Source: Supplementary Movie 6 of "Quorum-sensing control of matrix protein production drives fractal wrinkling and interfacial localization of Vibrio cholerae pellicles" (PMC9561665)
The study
The authors grow the bacterium Vibrio cholerae at the interface between liquid growth medium (LB) and a mineral oil overlay, where cells can form a community called a pellicle. They film mutants to test how extracellular matrix proteins and quorum sensing (chemical communication between cells) affect the form of the pellicle.

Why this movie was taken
It shows one of the quorum-sensing mutants, ΔhapR, made in wildtype V. cholerae. It lacks HapR, the high-cell-density master regulator, which represses matrix genes; the deletion locks cells in the low-cell-density mode. The view is from above, one panel with a circular field, taken with an SLR camera and telephoto lens. No fluorescent marker is described. Cultures were grown in 12-well plates at room temperature (20–21 °C). The printed clock runs from 24:00 h to 69:30 h; 92 frames imply about 30 min per frame. Scale bar 4 mm.

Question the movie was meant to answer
How does the appearance of the interface change over time in the ΔhapR mutant, and what surface pattern, if any, develops, when and at what size?

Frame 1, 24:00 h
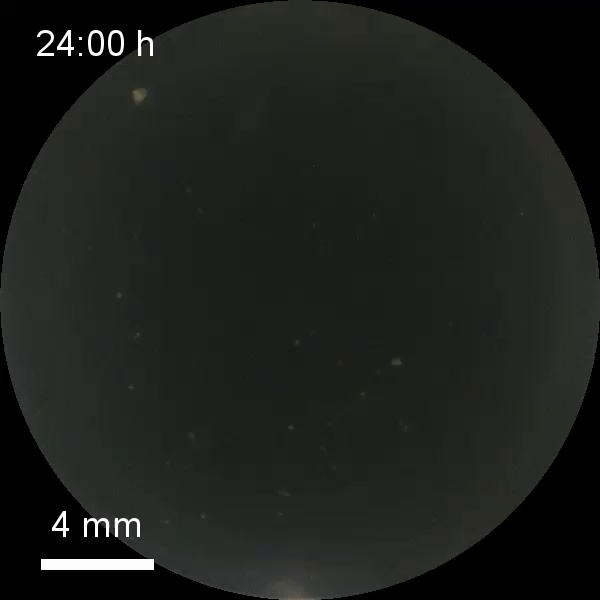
At this oil–medium interface, Vibrio cholerae cells can settle, divide and glue themselves into a pellicle, a living film held together by secreted matrix. From other work, that matrix consists mainly of the polysaccharide VPS plus proteins such as RbmA, which strengthens attachments between cells, and Bap1 and RbmC, which overlap in anchoring the film to surfaces [PMC3161981]. Normally, autoinducers accumulate as the population grows, HapR rises, and HapR represses the VPS genes and rbmA [PMC9578409]. Without HapR, crowding can no longer apply that brake, although the small RNAs upstream of HapR, Qrr1–4, should still fall as cells become dense. The experiment probes whether this changes the film's form: a growing film confined by the well wall can come under compression and buckle, at a wavelength that depends on its thickness and stiffness and on the fluids around it.

At 24 h, the interface, about 21 mm across in view, is dark and nearly featureless, with no folds or wrinkles even in the close-up. Contrast comes from light scattered or reflected by material and surface relief, so a thin, flat film could already be present unseen; this frame cannot distinguish that from sparse cells. The scattered bright specks might be small cell clusters or just debris. Any film has therefore not yet deformed visibly.

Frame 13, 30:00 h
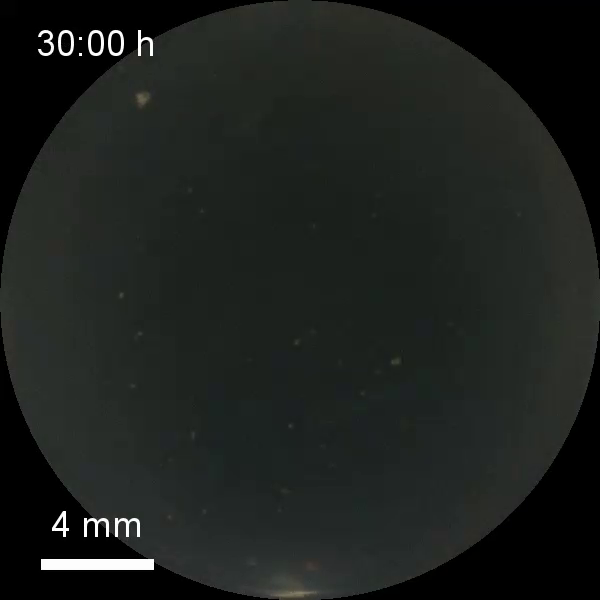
The ΔhapR population still shows no visible pellicle relief at 30 h. Over these six hours no wrinkle, fold or opaque patch appears, so any film is still too thin, or under too little compression, to buckle. Loss of HapR should relieve repression of matrix genes, but cells must still divide and accumulate matrix before a sheet can carry stress, and growth at 20–21 °C is slow. The one hint of build-up is a very slight haze: the centre of the field scatters a little more short-wavelength light by 30 h than at 25 h, as expected if cells or film accumulate, although cells suspended in the medium would do the same.

The specks keep their arrangement and drift inward in proportion to their distance from the centre, about 1% in all, or roughly 0.1 mm near the edge. A coherent layer being compressed evenly could do this, but so could a small change in liquid level that alters magnification, so it is not evidence of film stress. The specks do not visibly grow or multiply, making debris more likely than expanding microcolonies.

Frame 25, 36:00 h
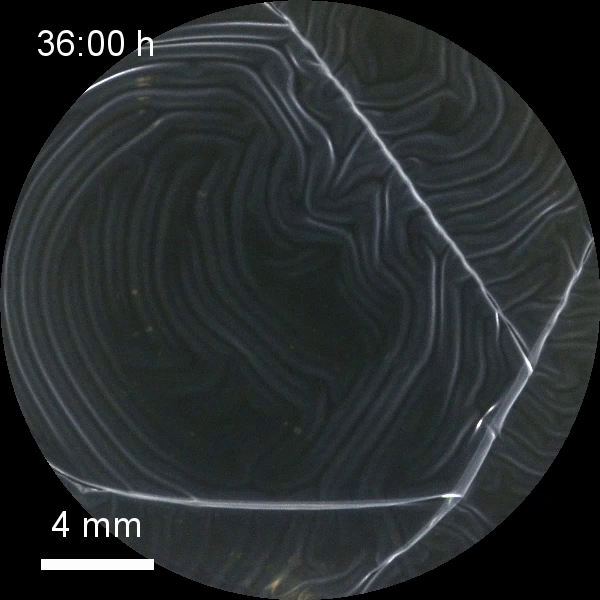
The ΔhapR cells now clearly form one continuous elastic pellicle, which buckles as it outgrows its confined area. Faint ridges show at 30:30 h and millimetres-long parallel wrinkles by 31 h, so a smooth, nearly transparent film probably already existed at 30 h. Their bright lines lie about 0.5 mm apart, but alternate lines match best, so crest and trough probably each catch light and one full wrinkle spans about 0.95 mm. That repeat is similar across the film, suggesting similar stiffness when averaged over millimetres. Until 33 h the wrinkles change direction every half hour, so the film is pliable and its stress is redistributing. The specks appear doubled through the wrinkles, so they probably lie beneath the film.

At 32:30 h deformation first concentrates into a sharp fold; by 33 h a straight fold lies parallel to it about 3 mm nearer the margin, having shifted or formed anew. A second fold, about 16 mm long, is sharp by 33:30 h, another forms by 35 h, and the folds meet at corners. Earlier work on densely seeded V. cholerae pellicles also found wrinkles localising into folds along straight boundaries [PMC8157956]. A fold takes up compression across itself but not along itself, probably why many wrinkles outside the long fold meet it at an angle. By 36 h wrinkles beside it zigzag, suggesting continued multidirectional compression. Division and matrix secretion probably drive this, though without wildtype here HapR's contribution cannot be judged.

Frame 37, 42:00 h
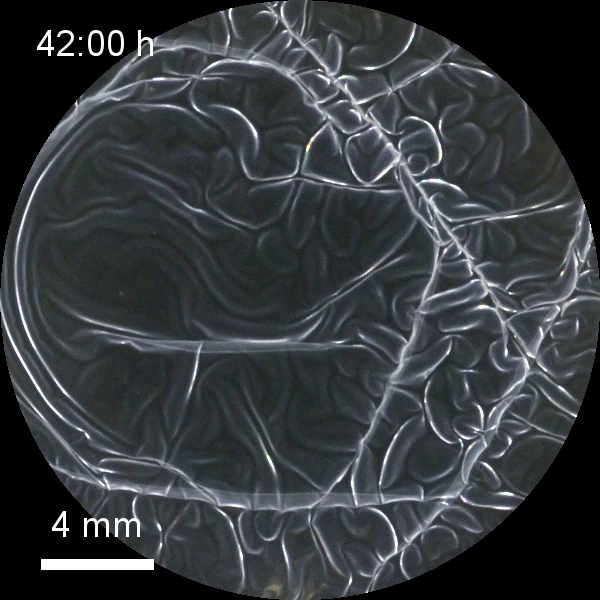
The ΔhapR pellicle keeps gaining area faster than its first folds can absorb it, so it divides into smaller, folded compartments. By 37 h a new fold runs from near the 16-mm fold toward the lower one, and by 40–41 h another crosses the central film. Short cross-ridges appear along the old folds, linking by 39–42 h into arcs and closed loops about 1–2 mm across. This supports the earlier idea that a fold relieves compression only across itself: the long fold now kinks, as expected if it is also squeezed lengthwise.

Major folds stay in place while the lower one broadens into a pale band, probably a doubled film lying over and drawing in material; matrix adhesion may hold its faces together. Shallow central wrinkles still turn and fade, so the unfolded film remains pliable. The wider features suggest thickening, but folding alone could also coarsen them.

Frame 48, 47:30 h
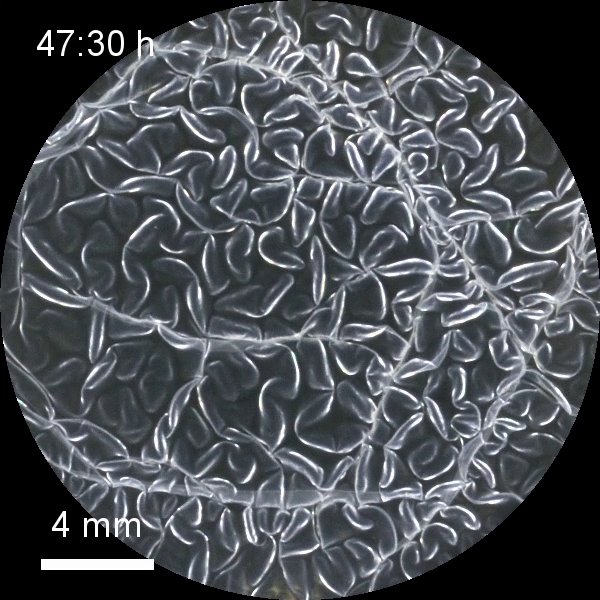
The ΔhapR pellicle passes from a pliable sheet with shifting wrinkles to one whose relief holds its place and only deepens. Until about 43 h the central film still rearranges: long shallow wrinkles fade or break into short curved pieces, while the arcs along one margin draw together into a narrower fold by 44 h. The central fold also extends toward that margin. From 43:30 h faint, short, curved ridges appear across the smooth compartments, mostly stay put, and sharpen through 47:30 h; the strips outside the early folds had already formed such ridges, so the change spreads inward from there.

These ridges are roughly 1–2 mm long and point in many directions, suggesting that the film is compressed about equally along all axes, with older folds limiting long-range sliding. In rugose V. cholerae pellicles, curved secondary ridges likewise replace the first wrinkles [PMC8157956]. Continued growth probably raises each ridge where it began, while thickening or matrix crosslinking may stop it migrating. The pattern fills in last in the compartments farthest from the early folds, and one near the margin remains shallow. Older folds gain more cross-ridges and kinks, so lengthwise compression continues there too.

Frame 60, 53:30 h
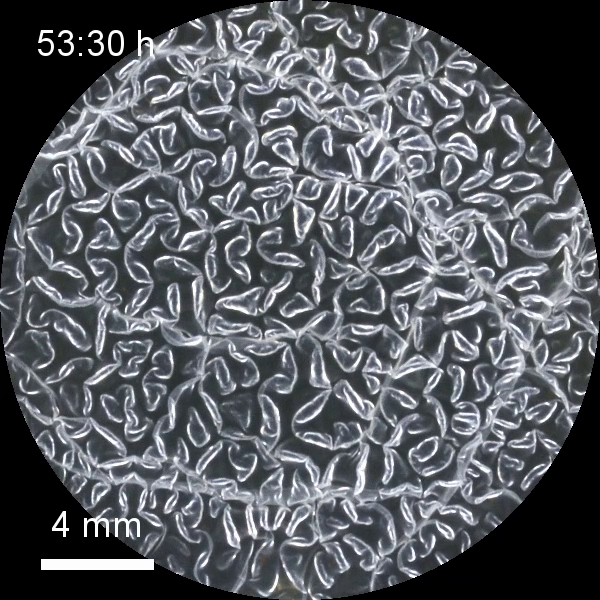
The ΔhapR pellicle now stores its extra area in a nearly locked array of raised or sunken lobes (top view cannot tell which) rather than in new long folds. Most ridges present at 47:30 h can be followed in place, but single soft curves become closed, steep-sided lobes, about 1–1.5 mm long and often only about 0.5 mm wide, with darker, probably flatter film between them. Many new ridges also rise in film that was flat. The lagging compartments near the margin fill in mainly by 50:30–51:30 h, so by 53:30 h the pattern is similar across the field: stress that started unevenly has become widespread.

From about 50 h, finer kinks appear along the lobes, and the formerly smooth pale band gains cross-ridges. Ridges, like the first folds, thus remain compressed lengthwise. In rugose V. cholerae pellicles, too, progressively finer wrinkles arise along the secondary ridges, the reverse of the coarsening seen in passive films [PMC8157956]. Continued matrix and cell accumulation probably drives this growth, while adhesion or crosslinking may pin the bases. The secondary crumples show that the film can still bend finely, so thickening alone does not set feature size.

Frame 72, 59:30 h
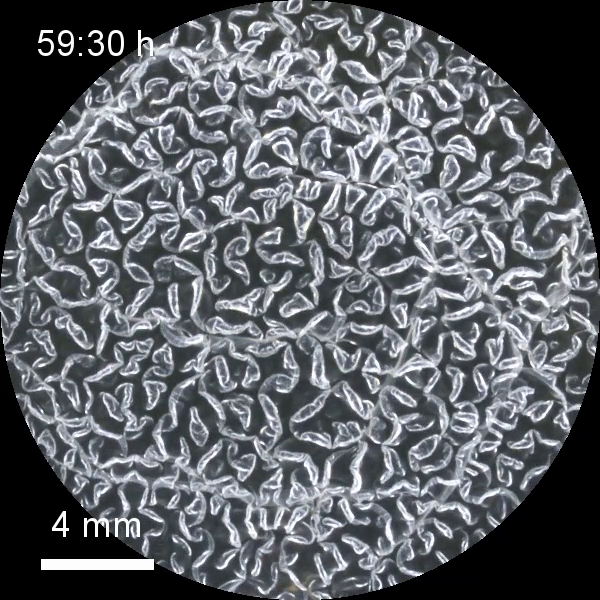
The ΔhapR pellicle has set out its main pattern and now takes up extra area in two ways: it crumples the lobes it has, and it raises small new ones in remaining flat gaps. Almost every lobe and major fold in the central field can be traced through these six hours. Their smooth, paired edges gradually become jagged and mottled, with kinks a few tenths of a millimetre apart, most clearly from about 56:30 h. The lobes hardly lengthen or merge, and there is no sudden rearrangement. This supports the idea that their bases are pinned while the film between them keeps expanding or being squeezed.

That film is compressed too. A triangular gap below the central fold, only faintly raised at 53:30 h, is a creased lobe by 56:30 h, and a handful of other flat patches gain relief. By 59:30 h, faint bumps about half a millimetre across stand inside several remaining gaps. Slow cell division and matrix secretion are the likely driver, though settling or water loss could sharpen the relief.

No tear or hole appears. In other V. cholerae biofilms, HapR at high cell density suppresses matrix genes and dispersal follows [PMC9578409], so persistence fits HapR's absence, but without wildtype here it cannot be attributed to it.

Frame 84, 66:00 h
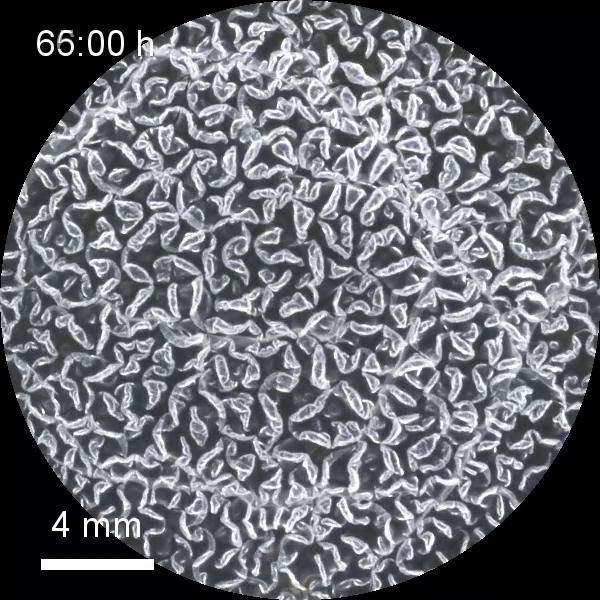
The ΔhapR pellicle is slowing toward a mechanical steady state, but compression has not ended. Nearly every lobe and old fold at 59:30 h is still recognisable at 66:00 h, with the same position, outline and length of roughly 1–1.5 mm. Many lobes look a little fuller and more opaque, and the crowded fold junctions become more crumpled. Several faint bumps in the flat film do mature: inside gaps and in the hollows of curved lobes, mottled patches sharpen into small, closed lobes about 0.4–0.6 mm across, while others stay faint. The film thus still adds buckles, but only where the first pattern left room, and smaller ones.

Net growth in area has therefore probably slowed rather than stopped, perhaps because nutrients or oxygen run low, while matrix accumulation may continue to thicken and cloud the film. In rugose pellicles, growth is slower under oil than in air because less oxygen reaches the cells [PMC8157956]. Top view cannot exclude lobes growing in height. The fixed main pattern also fits a crosslinked, pinned sheet. No tear or dispersal appears.

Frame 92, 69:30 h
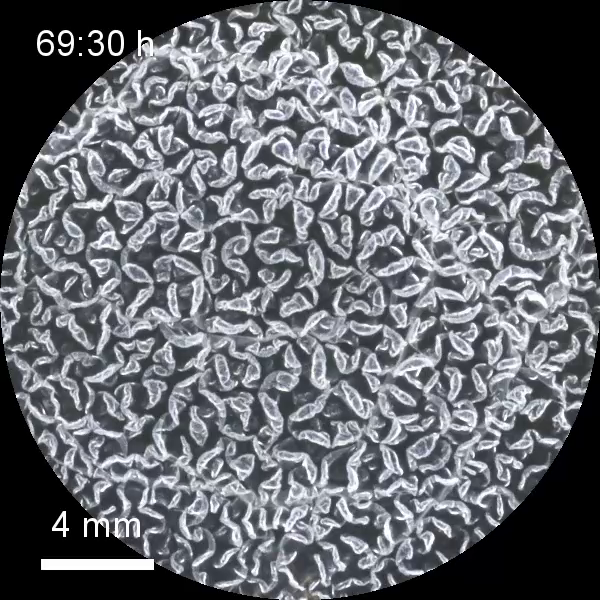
The ΔhapR pellicle ends the movie nearly arrested in shape. From 66:00 to 69:30 h, every lobe and old fold followed in close-up keeps its place and outline. Some lobes look slightly fuller and more opaque, a change too small to separate growth from added matrix. No full-sized lobe is added, merges or flattens; a few small bumps between lobes still sharpen, so slight compression persists in the last flat film. This supports the earlier reading that expansion has slowed greatly in a sheet whose main relief is fixed, probably by matrix adhesion within the folds and by nutrient or oxygen limits on growth.

Overall, this mutant's film wrinkles at 30:30–31 h with a repeat of about 0.95 mm, folds from 32:30 h, and sets a field-wide pattern of 1–1.5 mm lobes between 43:30 and about 53 h. Finer kinks follow from about 50 h, and small lobes then fill gaps until about 66 h. That pattern persists without tearing or visible dispersal. Deciding which features depend on HapR loss needs the wildtype for comparison.

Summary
*Vibrio cholerae* ΔhapR cells build a matrix-bound film between medium and oil. As cells divide and secrete matrix, the confined film probably gains more area than can lie flat, so it buckles. No relief shows from 24 to 30 h, though a thin, transparent film may already exist. Parallel wrinkles appear at 30:30–31 h and keep turning, showing a coherent but pliable sheet. From 32:30 h compression concentrates into long, sharp folds, which divide the film into compartments by 41 h. Short, curved ridges form first outside these folds and, from 43:30 h, across the central film; most then stay put, as if anchored by adhesion or crosslinking. They deepen into closed lobes that fill the field by about 53 h. Extra area then goes into finer crumpling, beginning near 50 h and clearest at 56–59 h, and into small new lobes in the remaining gaps until about 66 h. Change is slight by 69:30 h, probably as growth becomes limited. No tear or visible dispersal occurs.

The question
The movie clearly shows how the ΔhapR interface changes, but not which features depend on HapR. The interface is featureless at 24 h. Wrinkles with a repeat of about 0.95 mm (bright lines 0.5 mm apart) appear at 30:30–31 h, and folds many millimetres long form from 32:30 h; the 36:00 frame shows both. Short curved ridges of 1–2 mm are established by 47:30. They become a field-wide array of lobes, about 1–1.5 mm long and often about 0.5 mm wide, by about 53 h; the 59:30 and 69:30 frames show it persisting with finer crumples. The paper's other movies include no wildtype, but they help. With LuxO fixed in its low-density form as well (luxO D61E ΔhapR, Movie 7), wrinkles start near 40 h and the lobes stay rounded and smooth-edged to 84 h. Removing Qrr1–4 from that strain (Movie 8) brings wrinkles back to 30–31 h and restores jagged lobes. All three lack HapR, so the early, crumpled form here probably depends on Qrr small RNAs falling at high density, not on HapR loss alone. Each is a single film.

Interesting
First, the pellicle changes from moving wrinkles to fixed ridges at about 43–44 h. Matrix crosslinking or adhesion between folded faces may pin them. The change is clear, the cause uncertain. Tracking beads in the film, measuring its rheology over time, and deleting rbmA, bap1 or rbmC in this background would test it.

Second, lobes develop kinks a few tenths of a millimetre apart from about 50 h, well below the first wrinkles' repeat. Rugose pellicles make a similar cascade to finer wrinkles, attributed to uneven growth in the initial film [PMC8157956]. In the paper's rugose ΔrbmA film (Movie 1) lobes stay several millimetres wide and smooth, so RbmA may be needed; that strain differs in more than RbmA. The kinks are clear, the role of RbmA is a guess. Measuring RbmA in films with Qrr1–4 on and off, and varying it in this mutant, would test it.

Third, the main relief nearly stops changing by 66 h without visible dispersal. Nutrient or oxygen limitation may slow growth while matrix holds the shape. I am fairly sure of the arrest in outline, but height is unseen. Refreshing the medium or changing oxygen supply, while measuring height and cell division, would test this.

